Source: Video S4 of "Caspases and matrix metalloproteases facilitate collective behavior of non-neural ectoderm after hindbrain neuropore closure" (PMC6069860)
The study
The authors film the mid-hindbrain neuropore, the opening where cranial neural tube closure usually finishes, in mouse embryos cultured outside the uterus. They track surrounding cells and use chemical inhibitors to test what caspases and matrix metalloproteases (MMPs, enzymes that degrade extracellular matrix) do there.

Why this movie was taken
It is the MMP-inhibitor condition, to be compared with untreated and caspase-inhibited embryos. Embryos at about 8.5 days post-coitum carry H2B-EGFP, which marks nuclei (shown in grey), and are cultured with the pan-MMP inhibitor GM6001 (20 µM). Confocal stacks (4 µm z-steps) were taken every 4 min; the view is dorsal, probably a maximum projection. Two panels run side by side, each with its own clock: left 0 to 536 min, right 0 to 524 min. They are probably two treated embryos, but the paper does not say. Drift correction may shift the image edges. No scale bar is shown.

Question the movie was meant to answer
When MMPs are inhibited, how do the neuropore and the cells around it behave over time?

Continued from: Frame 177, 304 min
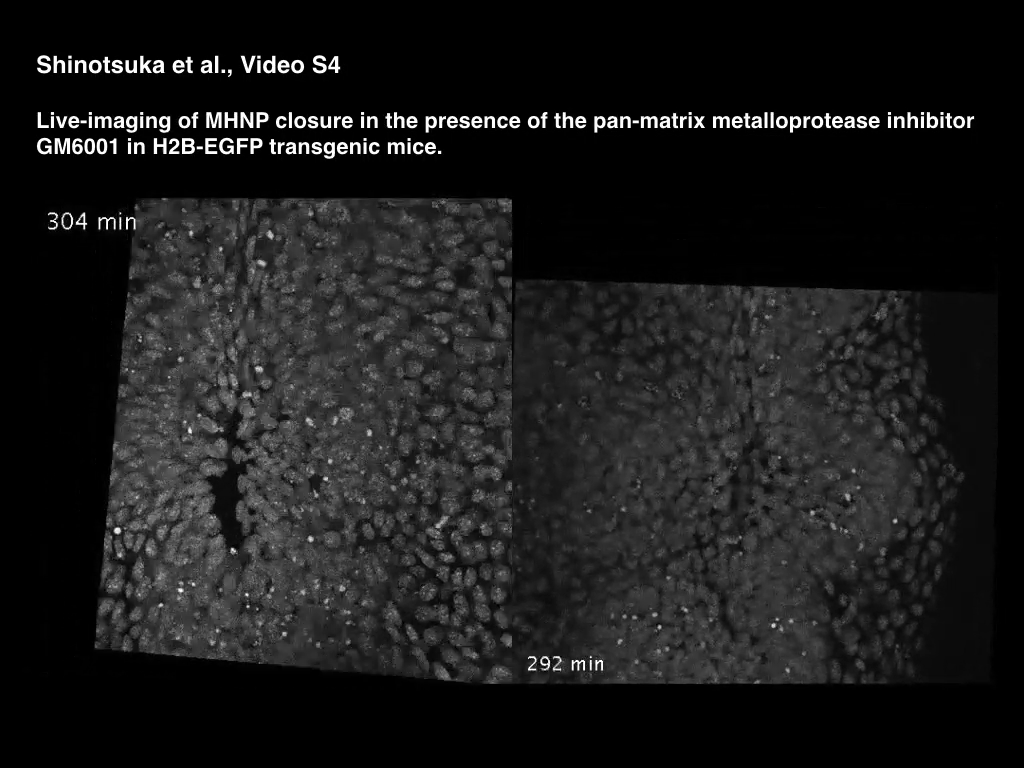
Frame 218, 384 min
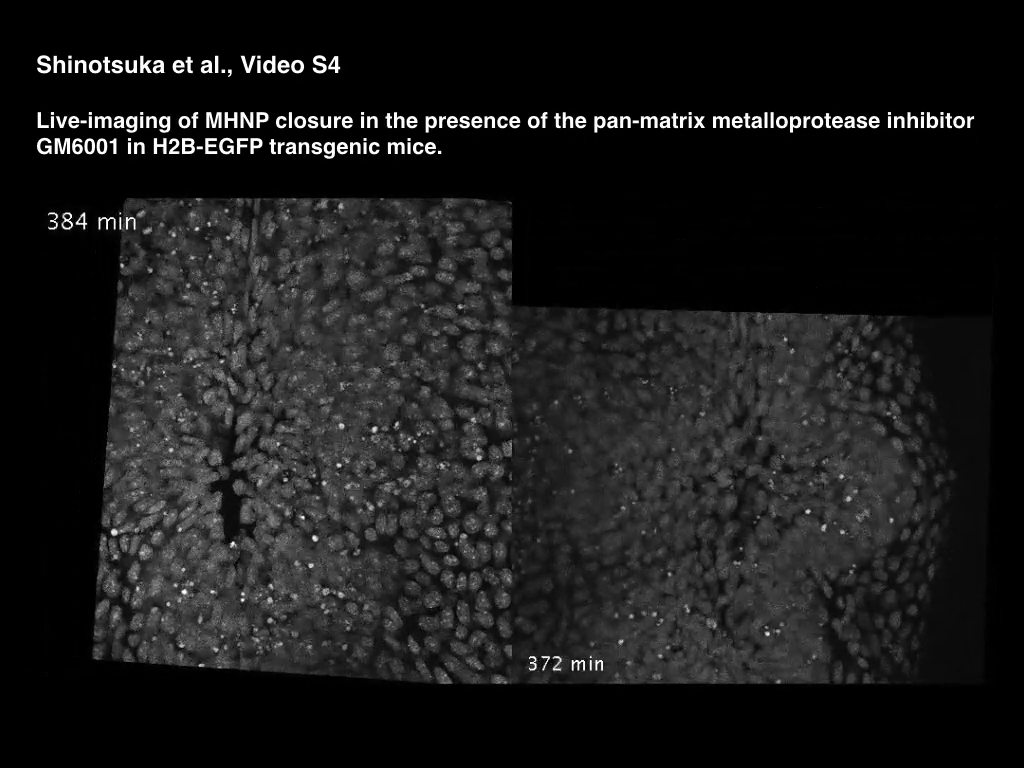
Rim cells of the left embryo close, lose and remake their bridge at the neck of the opening. The main opening narrows by roughly a fifth within the first 8 min, then keeps its width. Between about 336 and 370 min the rim nuclei part at the neck, so the opening and the branching cleft run together; by about 376 min nuclei bulge back across and separate them again. The net result over 80 min is a main opening with roughly a third less area, much of it from the neck closing, while the far tip hardly moves. Contacts at this neck are therefore probably provisional, although nuclei shifting in depth could also open and shut it. Surrounding nuclei become longer and more clearly radial, consistent with rim cells being drawn or crowded inward. GM6001 has not blocked closure outright, though it could slow it.

In the right embryo, the midline depression first becomes more distinct, around its 320 min mark, then narrows. Large rounded nuclei from both sides crowd across it, leaving small separate gaps by 372 min. This suggests renewed rim convergence, but depth drift could contribute and sealing is unproven.

Condensed fragments persist in both embryos and appear more numerous in the left embryo's broader fold, consistent with continuing apoptosis or slow debris clearance.

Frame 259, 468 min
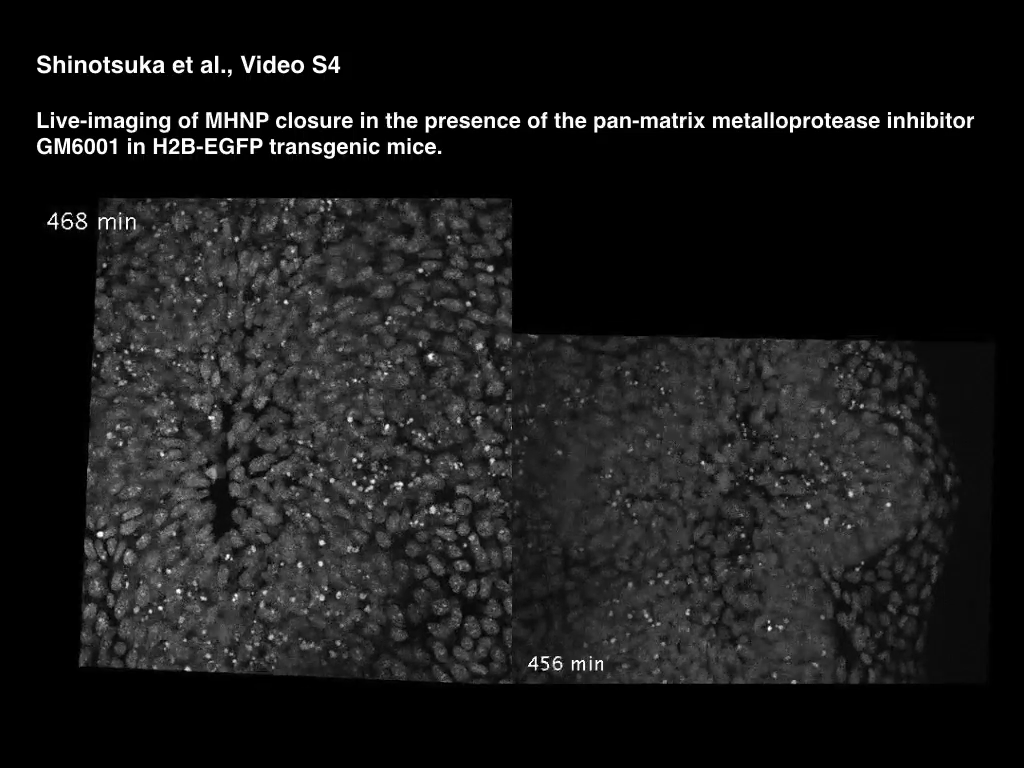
The left embryo's closure stalls: the main opening shrinks by about an eighth by 404 min, then keeps its size to 468 min. Rim nuclei still nearly meet at the neck, but the cleft behind it narrows only briefly and reopens by about 428 min. Dark spaces widen between rim nuclei on the broader fold's side, and cells on the two sides of the midline now drift slowly apart, by roughly a tenth per hour. The tissue around the opening is therefore probably being stretched sideways rather than gathered in, so the rim cells do not pack into a sealed bridge; a change in tilt could add to this. Impaired matrix remodelling could contribute, but so could growth of the underlying brain or declining culture health.

Behind the cleft, the seam's straight groove fades as nuclei cover it, consistent with maturing fusion or a depth change. Condensed fragments become denser in the broader fold, and some appear on the cleft margin, suggesting that apoptosis continues there or clearance lags.

The right embryo's depression reopens slightly, then breaks into small midline hollows, several containing fragments by 456 min. Its folds are probably joining unevenly around dying cells, though complete sealing remains unproven.

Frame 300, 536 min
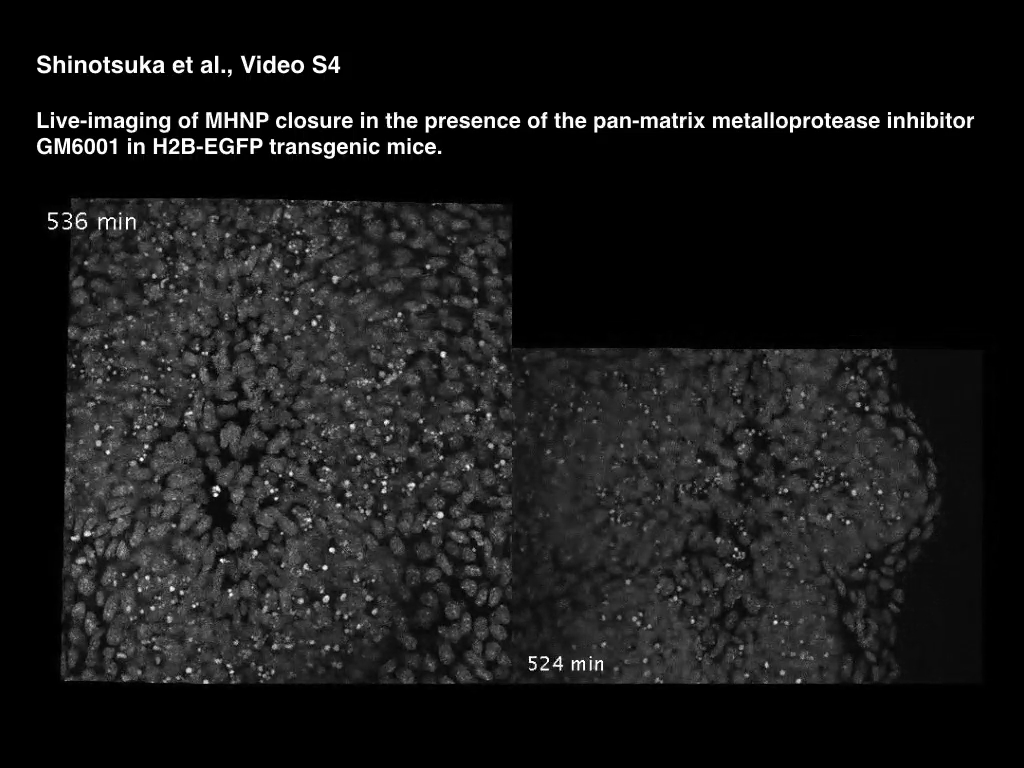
A rim cell at the neck of the left neuropore dies, and the opening beside it first widens, then shortens. Its nucleus is already bright and angular at 468 min and rounds up by about 476 min. The chromatin lines a ring by about 484 to 488 min, becomes a crescent by about 500 min and collapses from about 512 min into compact fragments that stay in the gap through 536 min. This sequence fits apoptosis, with the debris not cleared in that time. GM6001 therefore does not prevent cell death at the rim, though it may not be the cause.

The main opening grows by roughly a third in area up to about 508 min, while the dying cell rounds up at its neck. Rim nuclei then close across the neck within about 20 min. The opening ends about a quarter shorter than at 468 min, but no narrower and still open. Behind it, the cleft breaks up into scattered spaces between rounder nuclei, and the radial rosette loosens while cells on the two sides keep drifting apart. Rim cells have probably lost elongation or cohesion, or are being stretched apart; midline nuclei in the study's Video S2, without the inhibitor, also round up with spaces between them after closure, so the drug need not be responsible. In the narrower fold, one cell condenses its chromatin from about 488 min and probably separates it by 512 min, so division continues.

In the right embryo, fragment clusters collect in and beside persistent midline hollows, so complete sealing remains unproven.

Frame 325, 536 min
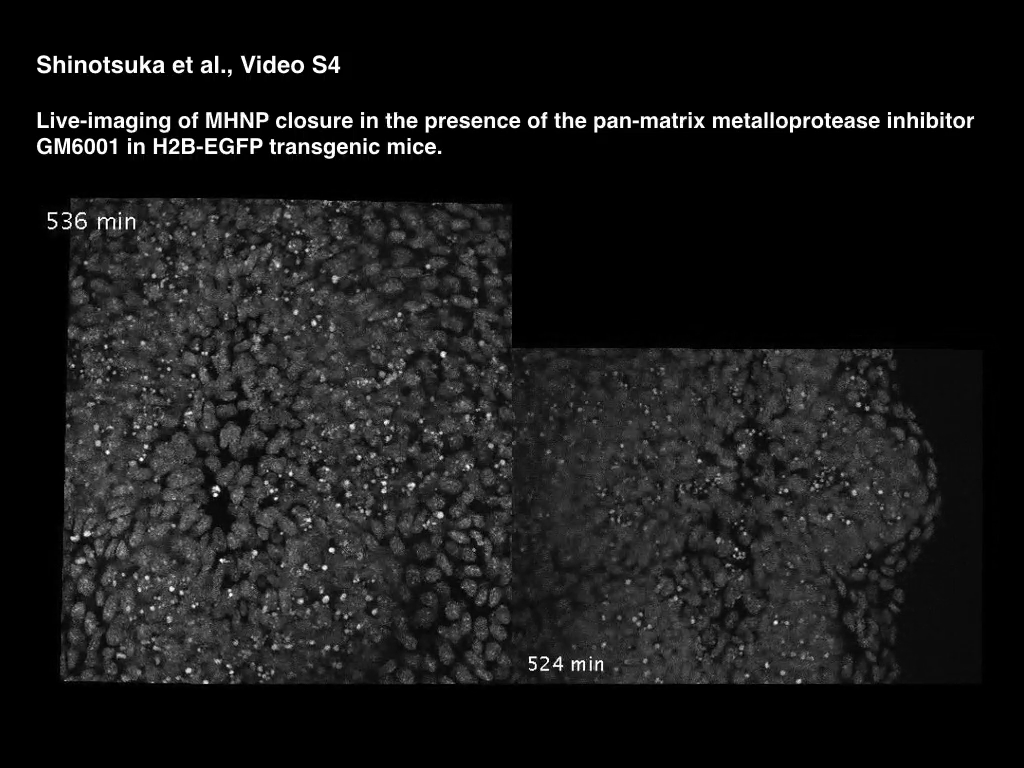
Neither embryo changes because no biological time passes: both clocks hold at their last values (536 and 524 min) and every nucleus keeps its place, so this is a held final image. The stillness is not evidence that closure has arrested.

The endpoint is a left neuropore reduced to a small opening, still holding the remains of the dead rim cell, with gaps between the rounded nuclei behind it. In the right embryo, fragment-filled midline hollows remain between closely approached folds. Across the movie, cells in GM6001 could divide, die and bring the rims together, but final sealing was incomplete on the left and unproven on the right. MMP activity is therefore probably not essential for rim convergence, if the drug was effective, but may help cells finish or stabilise closure. The left embryo's slowing began by about 170 min, when cells were still dividing, so declining culture health late on is unlikely to explain all of it, though it could have deepened the later stalls.

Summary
Closure of the mid-hindbrain neuropore requires two neural folds to converge, their rim cells to make contact and the joined tissue to seal. Under GM6001, both embryos started converging. The left gap first shortened (0 to 20 min), which fits zippering, then also narrowed from side to side, losing about 60% of its area in the first hour and nearly 90% by 168 min. It then slowed abruptly. Rim nuclei met across it by 196 min, but small holes opened into a cleft by about 252 min, and the neck reopened at about 336 to 370 min, so these contacts were probably patchy and provisional. Nuclei around this tip formed a radial rosette by 264 min. Late on, the opening widened while a rim cell died at its neck, probably by apoptosis (about 476 to 512 min), then shortened. A small opening, about 5% of the starting area, remained at 536 min. The right slit narrowed, with a reopening at about 60 to 100 min, into a faint midline depression, then broke into small hollows, several holding chromatin fragments from 456 min. Depth drift limits that reading. Some cells completed chromosome separation, while condensed fragments increased in both embryos.

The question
When MMPs are inhibited, the folds still converge and rim cells approach or meet, but closure is halting and is not shown to finish. Video S2 of the same study, filmed without the inhibitor, gives a comparison. Its two large gaps kept 33% and 47% of their area at 60 min, like the treated left gap (40%), so early convergence looks normal. They then fell to about 2% and 8% by 180 min, and the slower one to about 3% by 240 min before small spaces briefly reopened. The treated left gap instead held 13 to 14% from 168 to 204 min and was still open at 536 min. The treated right gap began smaller and shrank to a faint depression by about 216 min, so the delay is clear in only one embryo. Surrounding cells also differ in a second phase. In all three Video S2 embryos, after cells gather at the closing point, the tissue stretches along the midline (about 20 to 50% in total over 180 to 480 min). The treated embryos stretch less that way (about 8 to 15%), and the left one widens across the midline instead. This suggests that MMPs, or related proteases, matter more for finishing closure and for the cell movements after it than for bringing the folds together. Two treated and three untreated embryos, different starting sizes, possible tilt and no measure of drug activity keep this tentative.

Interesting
1. Condensed fragments, few at 0 min, are widespread in both embryos by the end. They also build up without the inhibitor, strongly in one Video S2 embryo, so the drug need not be the cause; normal patterned apoptosis, light and culture stress, or slow clearance could all add. I am confident of the accumulation, unsure whether it is greater than normal. Cleaved-caspase-3 staining and fragment lifetimes, compared with vehicle-treated and unimaged embryos, would test this.

2. Left rim nuclei form a radial rosette (264 to 384 min) that loosens by 536 min as they round up. Nuclei in Video S2 also gather radially and later round up with spaces between them, so loosening itself may be normal; what seems to be missing is the spread along the midline. Rim cells may be unable to let go of matrix or neighbours, or an unclosed gap may hold them back. I am moderately sure of the difference in movement, unsure of the mechanism. Membrane, actin and basement-membrane imaging, with drug added only after closure, could separate these.

3. Fragments cluster in small hollows in and beside the right midline late on. Neighbours may be engulfing dying cells, or debris may be trapped between unsealed folds. I am fairly sure of the clusters, unsure what encloses them. Membrane and lysosome markers, viewed in cross-section, would tell.

